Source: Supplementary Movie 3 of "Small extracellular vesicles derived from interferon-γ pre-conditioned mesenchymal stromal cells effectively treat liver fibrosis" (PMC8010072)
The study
The authors collect sEVs from human adipose-derived mesenchymal stromal cells, either untreated (sEVs) or pre-conditioned with interferon-γ (γ-sEVs), and test what they do to macrophages in culture and in mice with cirrhosis caused by carbon tetrachloride (CCl4).

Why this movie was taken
To watch macrophages in the living liver. CX3CR1-EGFP mice received CCl4 twice a week for 8 weeks, then an intravenous injection of PBS (vehicle, left), sEVs (middle) or γ-sEVs (right; 5 µg each). The exposed liver of the anaesthetised mouse was imaged 24 h later by two-photon microscopy. Green: CX3CR1-EGFP-positive cells. Red: blood vessels filled with Texas Red-conjugated 70 kDa dextran. The legend does not assign the yellow/orange or blue signal. Each panel follows one field; the printed clock runs from 0 to 15 min. Scale bar 50 µm; playback 300×.

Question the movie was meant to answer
What are the shape, position and movement of CX3CR1-EGFP-positive cells in CCl4-damaged liver, and do they differ between the three treatments?

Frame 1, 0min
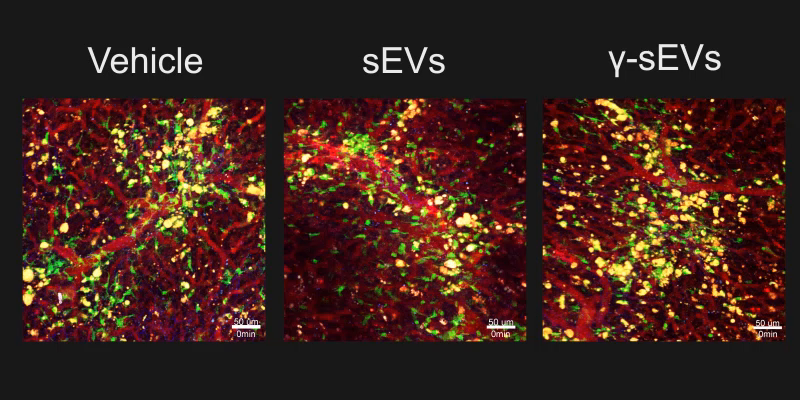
In this liver, repeated CCl4 injury has gathered CX3CR1-EGFP cells, probably mostly monocyte-derived macrophages, around larger vessels. Blood normally percolates through sinusoids between hepatocyte plates, where resident Kupffer cells, which are largely CX3CR1-low in other studies, clear debris. Hepatocytes near the central veins convert CCl4 into toxic radicals and die. Recruited monocytes become macrophages that can sustain scarring by activating stellate cells or, after a change of state, clear debris and degrade matrix. The experiment asks whether one dose of sEVs or γ-sEVs has altered these cells' shape, position or motility 24 h later.

Dextran fills a branching vessel and finer sinusoids in each field, so plasma reaches this tissue. In the vehicle liver, many EGFP cells are branched, with thin processes running along and over the vessel wall, as expected of cells anchored in tissue and sampling their surroundings. Many sEV-field cells look shorter and more compact, while in the γ-sEV field they are interspersed among abundant bright round bodies. Those bodies are unassigned; they could be ceroid-laden phagocytes, autofluorescent debris or cells that have taken up dextran, and they may hide EGFP cells. With one field per treatment and no movement yet, these differences may simply be regional.

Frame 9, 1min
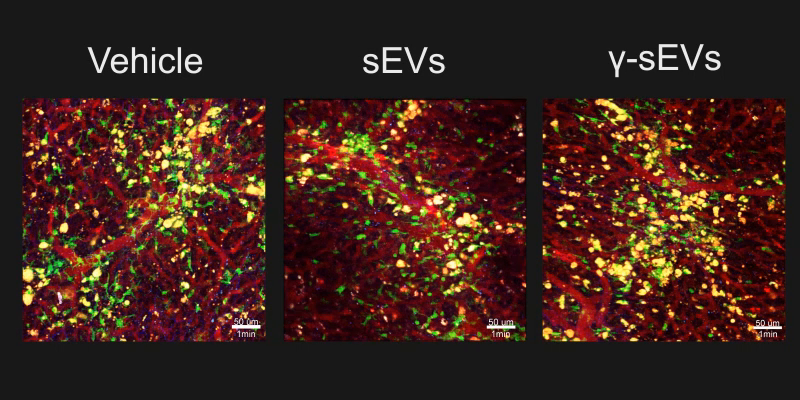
Over this first step most CX3CR1-EGFP cells stay at their posts in all three livers, as expected of macrophages lodged in injured tissue. The vehicle cells keep their branched outlines along the vessel, the dense cluster beside the sEV-field vessel holds together, and the γ-sEV cells remain among the same round bodies.

The sEV liver also holds a second kind of cell. A few small, rounded EGFP cells now appear between the scattered cells away from the large vessel, where nothing was visible before, while the round bodies and branched cells around them hold still. Small shared changes in outline can come from breathing or focus, but these cells change without their neighbours, so they are probably monocytes moving within the tissue or its sinusoids.

In healthy mouse liver, CX3CR1-GFP monocytes crawling along sinusoids average about 7 µm per minute (PMC4072804). With roughly half a minute between images, such a cell would shift only 3–4 µm per step, so one step cannot exclude slow crawling elsewhere or compare the treatments.

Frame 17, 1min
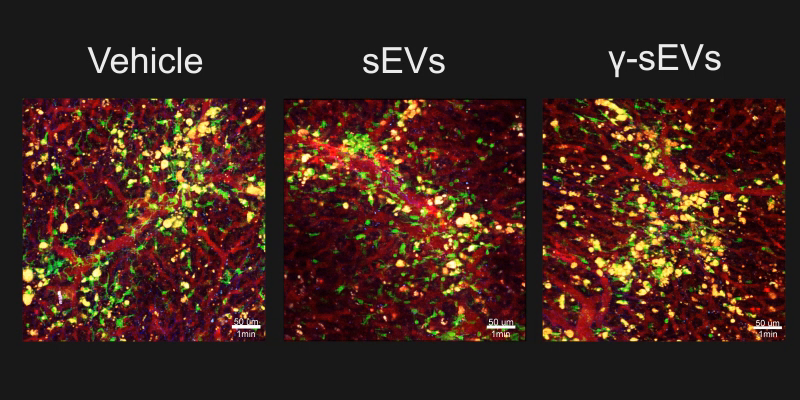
A rounded CX3CR1-EGFP cell in the γ-sEV liver, in the sinusoidal bed outside the dense focus, moves about 12 µm along the sinusoids between two images roughly half a minute apart, if it is the same cell. The round bodies beside it do not shift, so this is cell movement rather than tissue motion. Its compact shape and speed fit a monocyte crawling within the vessel, although only dextran marks the lumen.

Most EGFP cells remain settled. In the sEV field, the tight cluster of small, rounded cells beside the large vessel keeps its shape and neighbours; these cells are probably adhering to the wall or lodged just outside it, perhaps as a focus of recruited monocytes maturing into macrophages. Away from the cluster, another small rounded sEV-field cell comes into view among stationary neighbours.

The branched vehicle cells hold their places. Dextran still outlines the vessels without obvious spread into the tissue. Two populations are therefore emerging: sessile cells in all three fields and a few mobile ones.

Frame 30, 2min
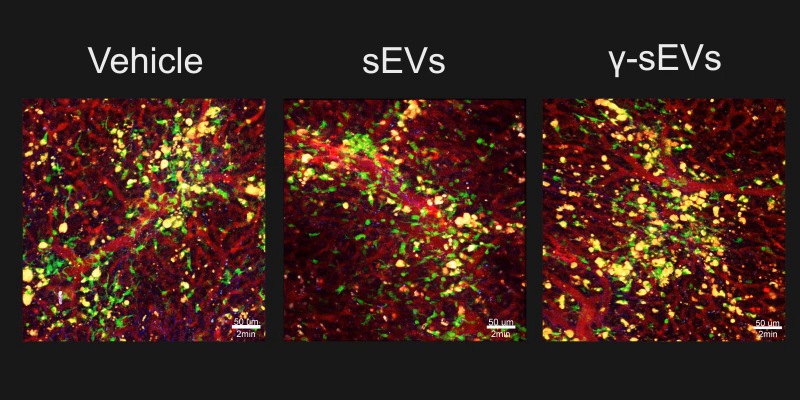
The branched CX3CR1-EGFP cells remain anchored into the second minute, while rounded ones keep moving between them. In the γ-sEV liver, a rounded EGFP cell outside the dense focus moves about 9 µm between round bodies that stay fixed. In the sEV liver, a second small rounded cell appears a few cell widths from an existing one below the large vessel.

The vehicle cells draped over the large vessel keep their thin arms along its wall, which argues for stable adhesion to wall or matrix. In CCl4-fibrotic mouse liver, other workers found that CX3CR1-GFP cells with fixed bodies move their processes at about 1.4 µm per minute (PMC10945343). Movement that small would be hard to resolve here, so fine probing remains possible.

One slender EGFP process in the vehicle field runs to a bright round body and stays there. This could be a macrophage holding or engulfing debris, although overlap in depth could look the same. Nearby vehicle structures change sharpness together, so a small focus shift is likelier than vessels closing.

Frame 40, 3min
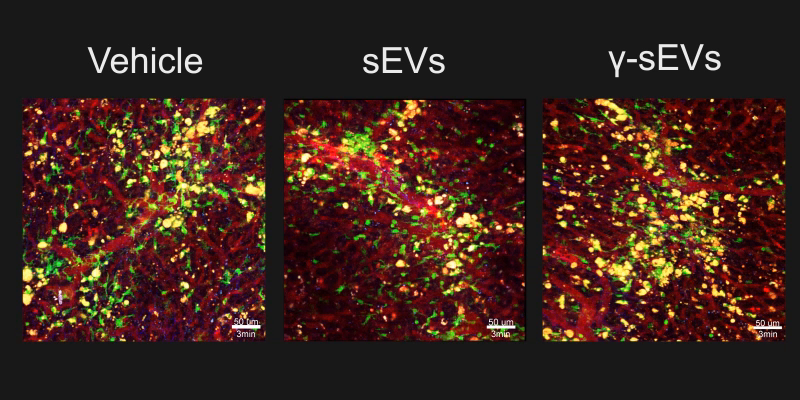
Rounded CX3CR1-EGFP cells come and go while the branched ones hold their places after three minutes on the clock. In the γ-sEV liver, the rounded cell that had begun to move continues in the same direction and then leaves view. In the sEV liver, a small rounded cell appears right against another below the large vessel, and a rounded end pushes out from a curved cell nearby. Other workers describe the same two populations in CCl4-fibrotic liver: process-bearing cells whose bodies stay put in the tissue, and amoeboid cells in the vessels moving at about 8 µm per minute (PMC10945343). The mobile cells here are probably monocytes of that second kind, although vessel wall and cell type are not labelled.

The branched vehicle cells still straddle the same stretches of vessel with their main arms in place, and the sEV cluster remains beside its vessel. Integrin-based attachment to endothelium or scar matrix probably holds them. The round bodies are equally fixed, so they are unlikely to be free in flowing blood.

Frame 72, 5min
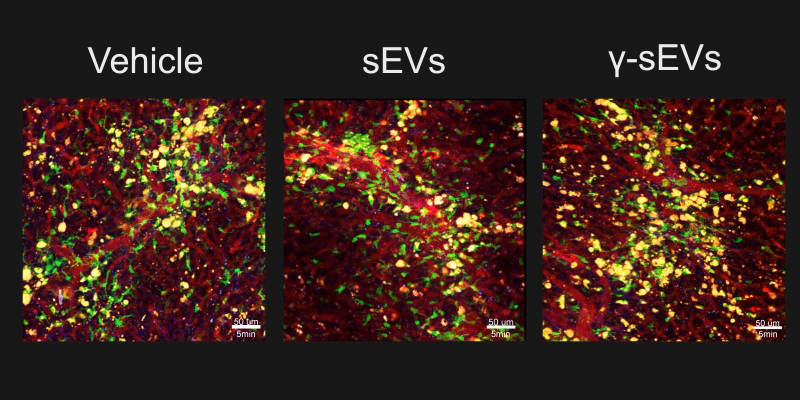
The anchored CX3CR1-EGFP cells remain sessile in all three livers at five minutes, but the mobile ones are now clearly searching rather than drifting. In the γ-sEV liver, a rounded cell moves away from a round body and then returns to it, covering about 14 µm in half a minute on the way back. Such a reversal argues against passive carriage by blood. In the sEV liver, the rounded end beside a curved cell has advanced about 12 µm over the last few minutes, roughly 3 µm per minute. Late in the interval an EGFP cell appears in a dextran-filled sinusoid of the vehicle liver too.

The slender vehicle process still meets the same round body, with neither retraction nor visible enclosure. In cultured macrophages a phagocytic cup often closes within minutes, so this weakens the idea of active engulfment. Lasting attachment, a target too large to swallow quickly, or overlap in depth are likelier.

Dextran still outlines the same vessels, but the large vehicle and γ-sEV vessels have lost more than a tenth of their starting brightness while round bodies have not. Dextran clearance, reduced filling or drift in depth could explain this.

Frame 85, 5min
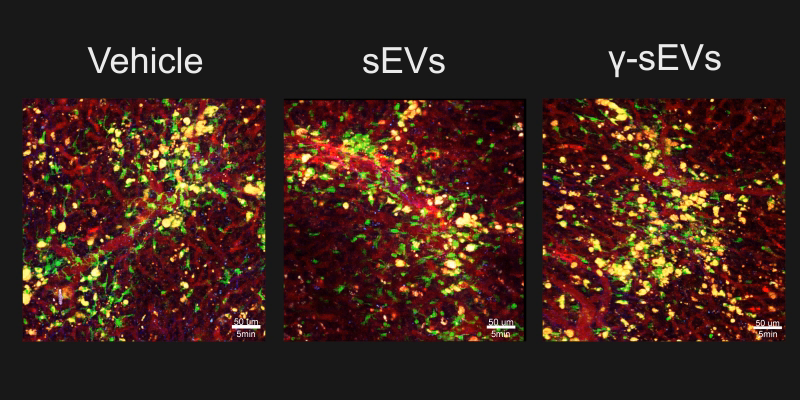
A rounded CX3CR1-EGFP cell travels along a dextran-filled sinusoid in the vehicle liver, just off the large vessel. It shifts about 13 µm in roughly half a minute, if it is the same cell, while branched cells and round bodies beside it stay put. That is near 25 µm per minute, at the top of the 2–21 µm per minute range reported for monocytes crawling in healthy liver sinusoids (PMC4072804), so it may be a fast crawler or one partly carried by flow. Mobile cells are therefore not confined to the sEV-treated livers.

In the sEV liver, many scattered cells away from the large vessel keep their short, elongated shapes and their spacing, just as the perivascular cluster does. Staying put is therefore not limited to cells packed together. These cells may be fitted into narrow spaces along sinusoids or scar fibres.

Dextran in the finer sEV-field vessels dims and sharpens unevenly, but neighbouring cells change clarity too, so a shift in depth is likelier than altered perfusion.

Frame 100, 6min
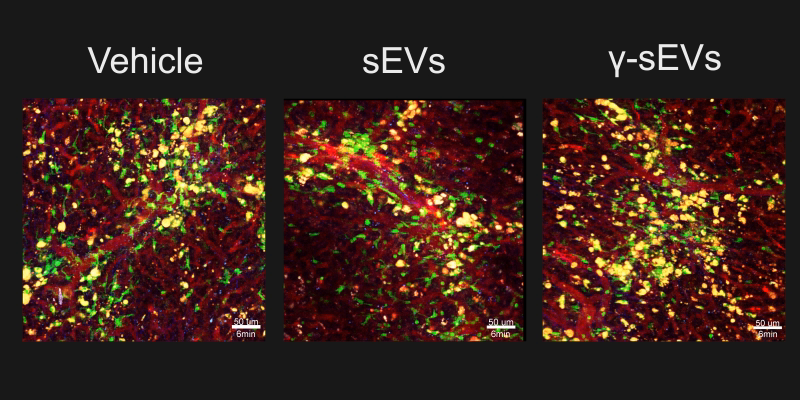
Mobile CX3CR1-EGFP cells pass through while the settled ones stay in place through the sixth minute. The vehicle cell advances farther along its sinusoid and then leaves view. In the γ-sEV liver, the rounded cell that had lingered against a round body disappears, another shows up close by for one image, and several more appear around a large vessel. These brief appearances fit monocytes crossing the imaged depth within or beside blood vessels.

In the sEV liver, one slender EGFP cell lies along the edge of the large vessel, where it has been since the start. It and its neighbours now look longer and more slanted, but vessel wall, dextran and round bodies slant with them, so tissue displacement while the image was taken explains this better than cells arriving or stretching out. The cell is probably a macrophage spread along perivascular matrix.

Its presence tempers the first note's impression that sEV-field cells are mostly compact. The branched vehicle cells and the sEV cluster keep their arrangement.

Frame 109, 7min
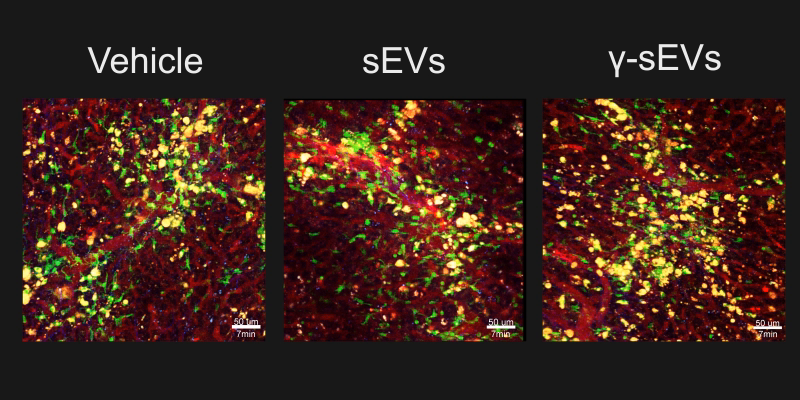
The slender EGFP cell along the large sEV-field vessel still borders the same stretch of wall, so it is more likely a spread, adherent macrophage than a patrolling monocyte. A patroller would by now have slid tens of micrometres. It looks shorter again as the vessel around it loses its slant, which supports tissue displacement over true change in shape. In the γ-sEV liver the turnover is different: several rounded EGFP cells around a large vessel vanish between images, as expected of monocytes passing through, while the dense focus holds its arrangement.

Along the middle of the sEV vessel, the unassigned third signal becomes slightly more evident while dextran looks patchier. If that signal is second harmonic from collagen, the plane may now cut more of the fibrous sheath. A small depth shift explains this better than new matrix, since collagen does not build up in a minute.

Near the vehicle vessel, a pale streak gives way to a diffuse patch while nearby cells hold still. This could be a particle or a fixed structure moving out of focus; its identity is unclear.

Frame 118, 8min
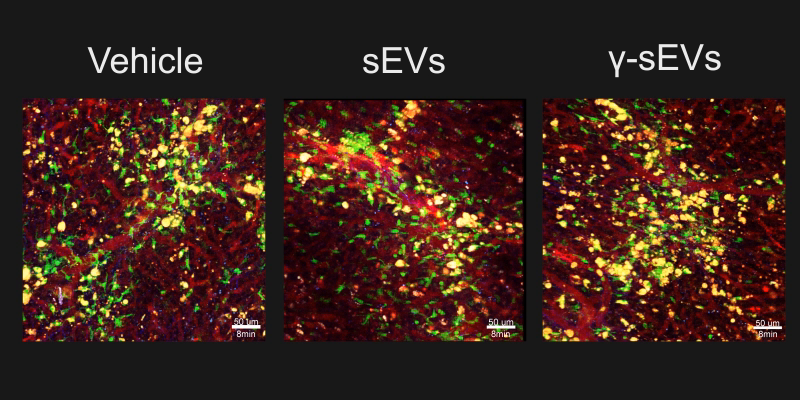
A rounded CX3CR1-EGFP cell in the sEV liver breaks away from the curved cell it had been joined to for several minutes and now sits more than a cell's width from it. The curved cell keeps its own shape and place, so this is probably a slow-moving cell leaving its neighbour, although a shed fragment cannot be excluded. It shows that motile cells here range from the fast vehicle traveller to ones covering only 2–3 µm per minute.

The settled population stays stationed at eight minutes. In the vehicle liver, cells and round bodies have slid together by about 6 µm, which is tissue drift rather than migration. In other fibrosis models, macrophages beside stellate cells exchange short-range growth signals with them; lasting residence near vessels would suit that, though stellate cells are not labelled here.

The sEV perivascular cluster looks more like tightly packed, rounded cells as a ring-shaped body nearby fades and the dextran band narrows. These change together, so a depth shift is likelier than constriction. The pale vehicle streak has returned to the same spot, which fits a fixed structure moving in and out of focus.

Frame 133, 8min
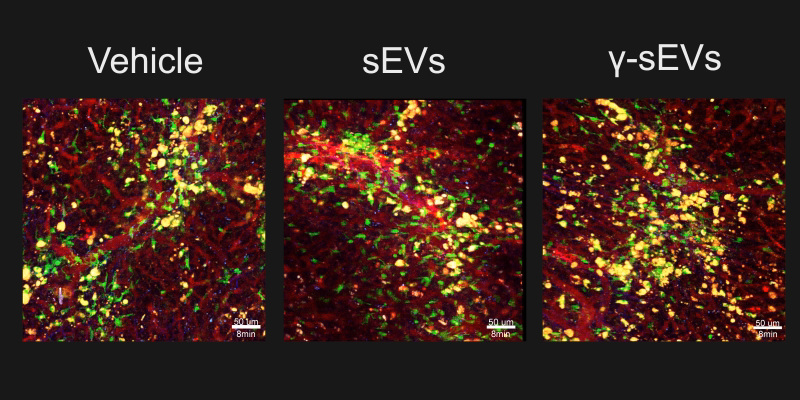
Three small, rounded CX3CR1-EGFP profiles line up along a branch of the large vessel in the γ-sEV liver, where none was visible half a minute earlier. They could be several monocytes entering together or one cell caught at successive positions; the round bodies beside them do not move. In the sEV liver, the rounded cell that had broken away from the curved cell shifts slightly farther from it.

The settled cells keep their stations while the perfused bed comes into view differently. The sEV dextran band beside the cluster broadens and brightens, and a fine side channel appears from it, while the cluster looks smaller and more broken up. This joint change fits a return in depth better than vasodilation or cells dispersing. The side channel is probably a perfused tributary or sinusoid that was already there.

Vehicle sinusoids stand out between dark hepatocyte plates. Healthy sinusoids are fenestrated, so 70 kDa dextran can enter the thin space of Disse; the lack of obvious dextran spread therefore does not exclude changes in sinusoidal permeability.

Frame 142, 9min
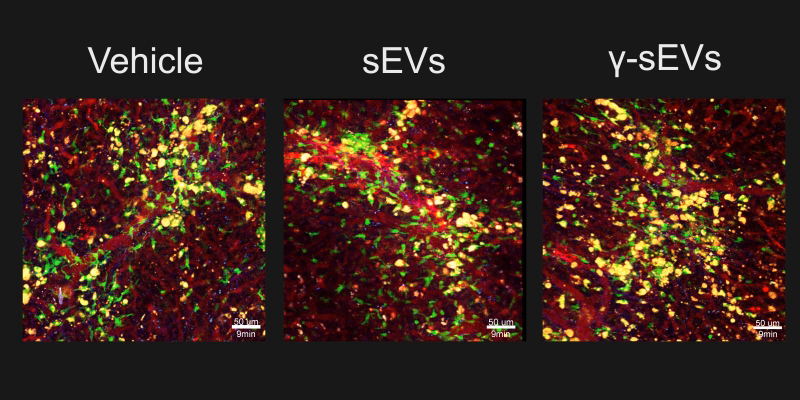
The branched CX3CR1-EGFP cells remain settled in their perivascular positions. In the vehicle liver they still bridge the same vessel and round bodies, with no clear extension, retraction or detachment, and no rounded travellers are evident in this interval.

In the sEV liver, the cluster looks fuller again while its major cells keep their places, which supports the depth explanation for its recent fragmentation. Elsewhere in that field a slender EGFP cell lengthens into view between the scattered cells, and rounded cells keep changing place.

In the γ-sEV liver, most of the profiles that had lined up along the vessel branch are gone, but one or two small ones stay near the branch point, so a monocyte may pass or stop. A dextran-filled channel away from the dense group also stands out slightly more. It may be an existing sinusoid coming into focus, though a brief change in perfusion cannot be excluded.

Staying put need not mean inactivity: macrophages can secrete matrix-degrading enzymes or cytokines without moving, so treatment could alter their function without altering motility.

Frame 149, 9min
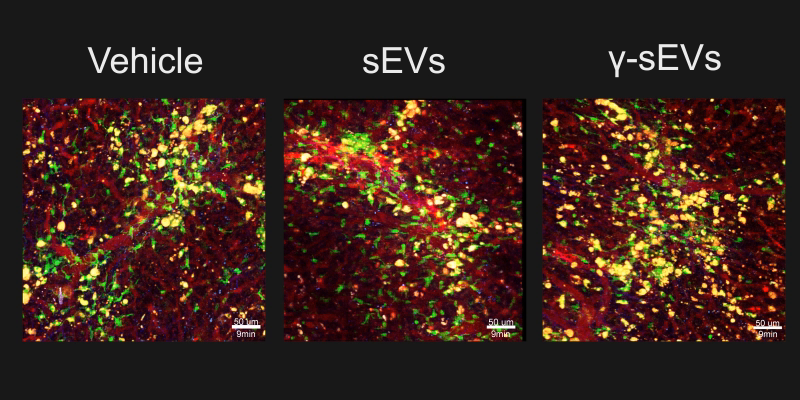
The CX3CR1-EGFP cells show no change in any of the three livers, and neither do the vessels, because no new image was recorded in this interval; its stillness says nothing about motility. The clock still reads 9 min.

The held view is useful for reading cell arrangement. In the dense γ-sEV focus, EGFP cells are wedged between round bodies, and a long, curved EGFP-positive process leads into the group. Extended processes are therefore not confined to the vehicle liver, so the first note's contrast in cell shape should not be read as a treatment effect.

Several EGFP cells border round bodies. In other CCl4 studies, macrophages that have cleared dead hepatocytes accumulate autofluorescent ceroid, so this focus may mix laden phagocytes with newer EGFP-high cells. That remains a guess, because overlap in depth could create the same contacts.

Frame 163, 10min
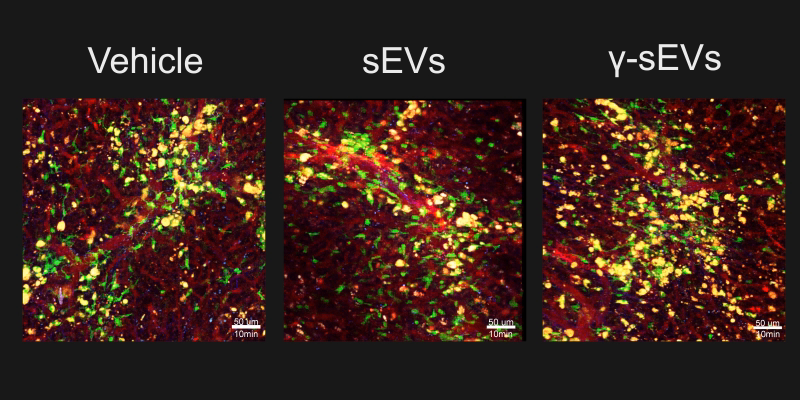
The sEV liver's slender EGFP cell along the large vessel is a long-term occupant: at ten minutes it still lies against the same stretch of wall. It and the profiles beside it look longer for one image, much as at 6 min, and vessel edge and neighbours slant with them, so displaced tissue is likelier than macrophages stretching out.

Elsewhere in the same field the cells are less settled. Among the scattered cells, a long, curved EGFP cell appears in a gap that was empty half a minute before, beside a round body that stays still. A cell crawling through a narrow sinusoid would take such a drawn-out shape. In the γ-sEV liver, rounded cells appear for single images outside the dense focus.

Rounded, elongated and stretched cells thus occur together under one treatment, so local setting and movement probably both shape them. In other tissues macrophages align along collagen bundles, and scar around this vessel could guide the settled cells similarly. Branched vehicle cells hold their arrangement.

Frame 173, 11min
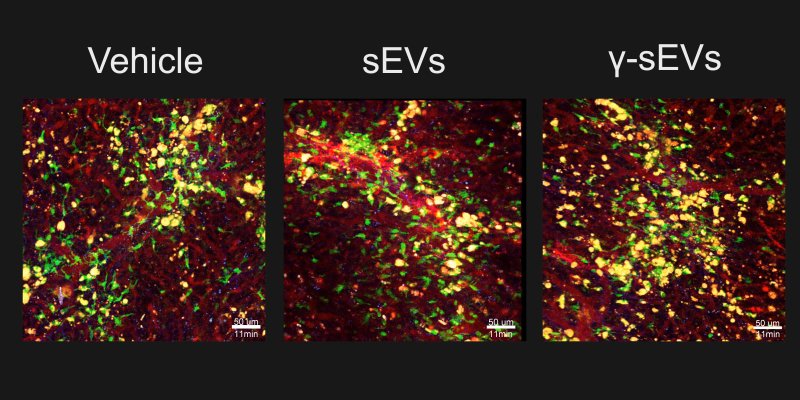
Mobile CX3CR1-EGFP cells continue to change place in the sEV liver at eleven minutes. Among the scattered cells, the long, curved cell is gone in the next image and a rounder one lies about a cell's length away. They may be one monocyte shortening as it moves on, though identity across the step is uncertain. Additional small EGFP profiles appear around it while the nearby round body and branched cell stay fixed.

Along the large sEV vessel, profiles return to shorter, irregular outlines as the tissue loses its slant, but the slender cell remains against the wall. That fits relaxation of displaced tissue better than coordinated retraction.

Dextran brightens along the vessel stretch next to the cluster, and the ring-shaped body that faded near 8 min becomes distinct again. That return suggests a fixed structure, perhaps a looping sinusoid seen end-on or a phagocyte holding dextran at its rim. In the γ-sEV liver, one rounded EGFP cell beside a round body is seen in a single image. Vehicle cells keep their arrangement.

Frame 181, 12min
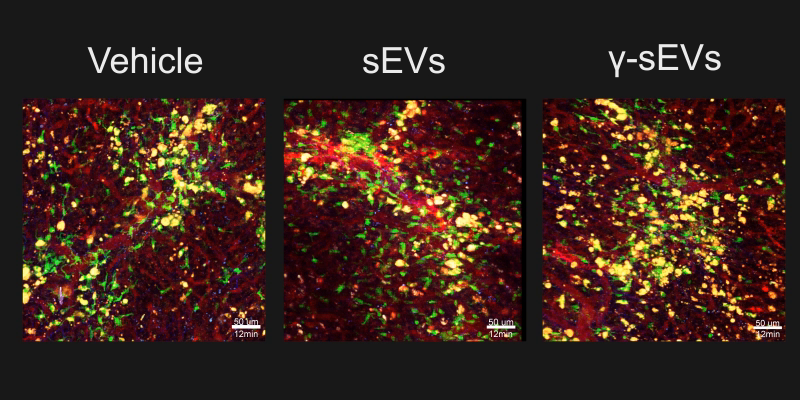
More CX3CR1-EGFP cells enter view in the sEV liver through the twelfth minute, chiefly among the scattered cells away from the large vessel. Small rounded and elongated cells now occupy gaps that were empty in the previous image, while round bodies and longer-settled EGFP cells between them keep their places and brightness. Arriving monocytes explain this better than a change in depth alone, which should alter the settled structures too; where they come from is not visible.

The short, irregular cells lying across the middle of the large vessel keep their shapes and neighbours. They probably rest on the outside of the vessel or in scar around it, although depth overlap could also place them across the lumen. The unassigned third signal persists there, consistent with a fixed collagen sheath, but its identity remains a guess.

The cluster looks slightly fuller while the uppermost dextran strand beside it fades, which may reflect local tissue displacement. Vehicle and γ-sEV cells show little comparable turnover in this interval.

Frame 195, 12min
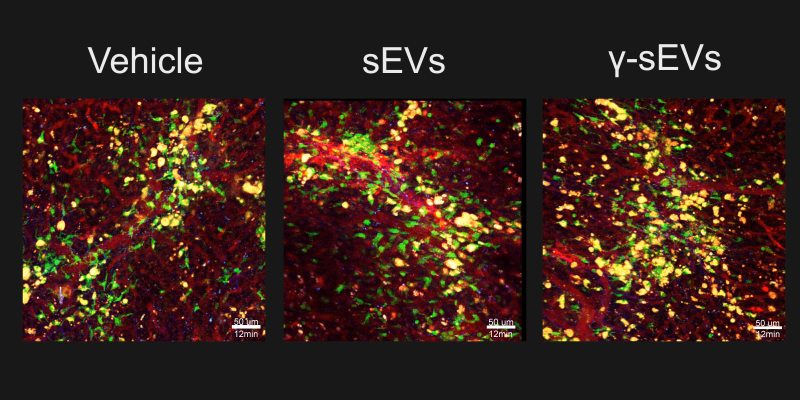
CX3CR1-EGFP cells crowd the tissue beside the large vessel in the sEV liver, where gaps had separated them minutes earlier. They look larger and softer in this image, and so do the settled cell and round body among them, so a depth shift adds to the impression. The number of separate cells still rises, which suggests continuing arrival.

The branched cells of the vehicle liver hold their main positions, and the long process reaching a round body stays in place. A different slender EGFP profile in the denser part of that field drops from view for this image, as it had near 8 min. Nearby sinusoids change clarity with it, so depth probably explains the loss better than one macrophage letting go, although retraction cannot be excluded.

All three fields change at the same step because the movie refreshes only about every half minute; abruptness alone is therefore no evidence for or against depth. Independent change among fixed neighbours is the better sign of a moving cell. The γ-sEV focus remains in place.

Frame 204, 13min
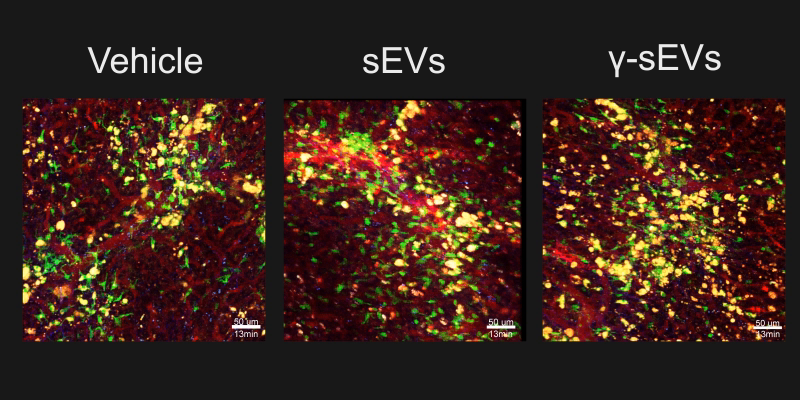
The extra CX3CR1-EGFP cells in the sEV liver remain after the tissue sharpens again, so they were not merely an effect of the soft previous image. Rounded and elongated cells lie close together beside settled neighbours, and several change place between images while the round bodies do not. Some pause, so this looks like a mixture of crawling and stopping. In the γ-sEV liver a few rounded cells also appear outside the dense focus, but its own cells stay wedged among the round bodies.

The slender cell along the sEV vessel persists. It looks longest in one image, when the surrounding vessel slants as at 6 and 10 min, then shortens with it. The unassigned third signal changes texture but does not clearly strengthen, so it gives no support for cells extending along newly exposed collagen.

In the vehicle liver, the pale streak again becomes a diffuse patch, supporting a fixed structure. Branched cells there hold their places. Motility now looks different between these fields, though one field each cannot tie that to treatment.

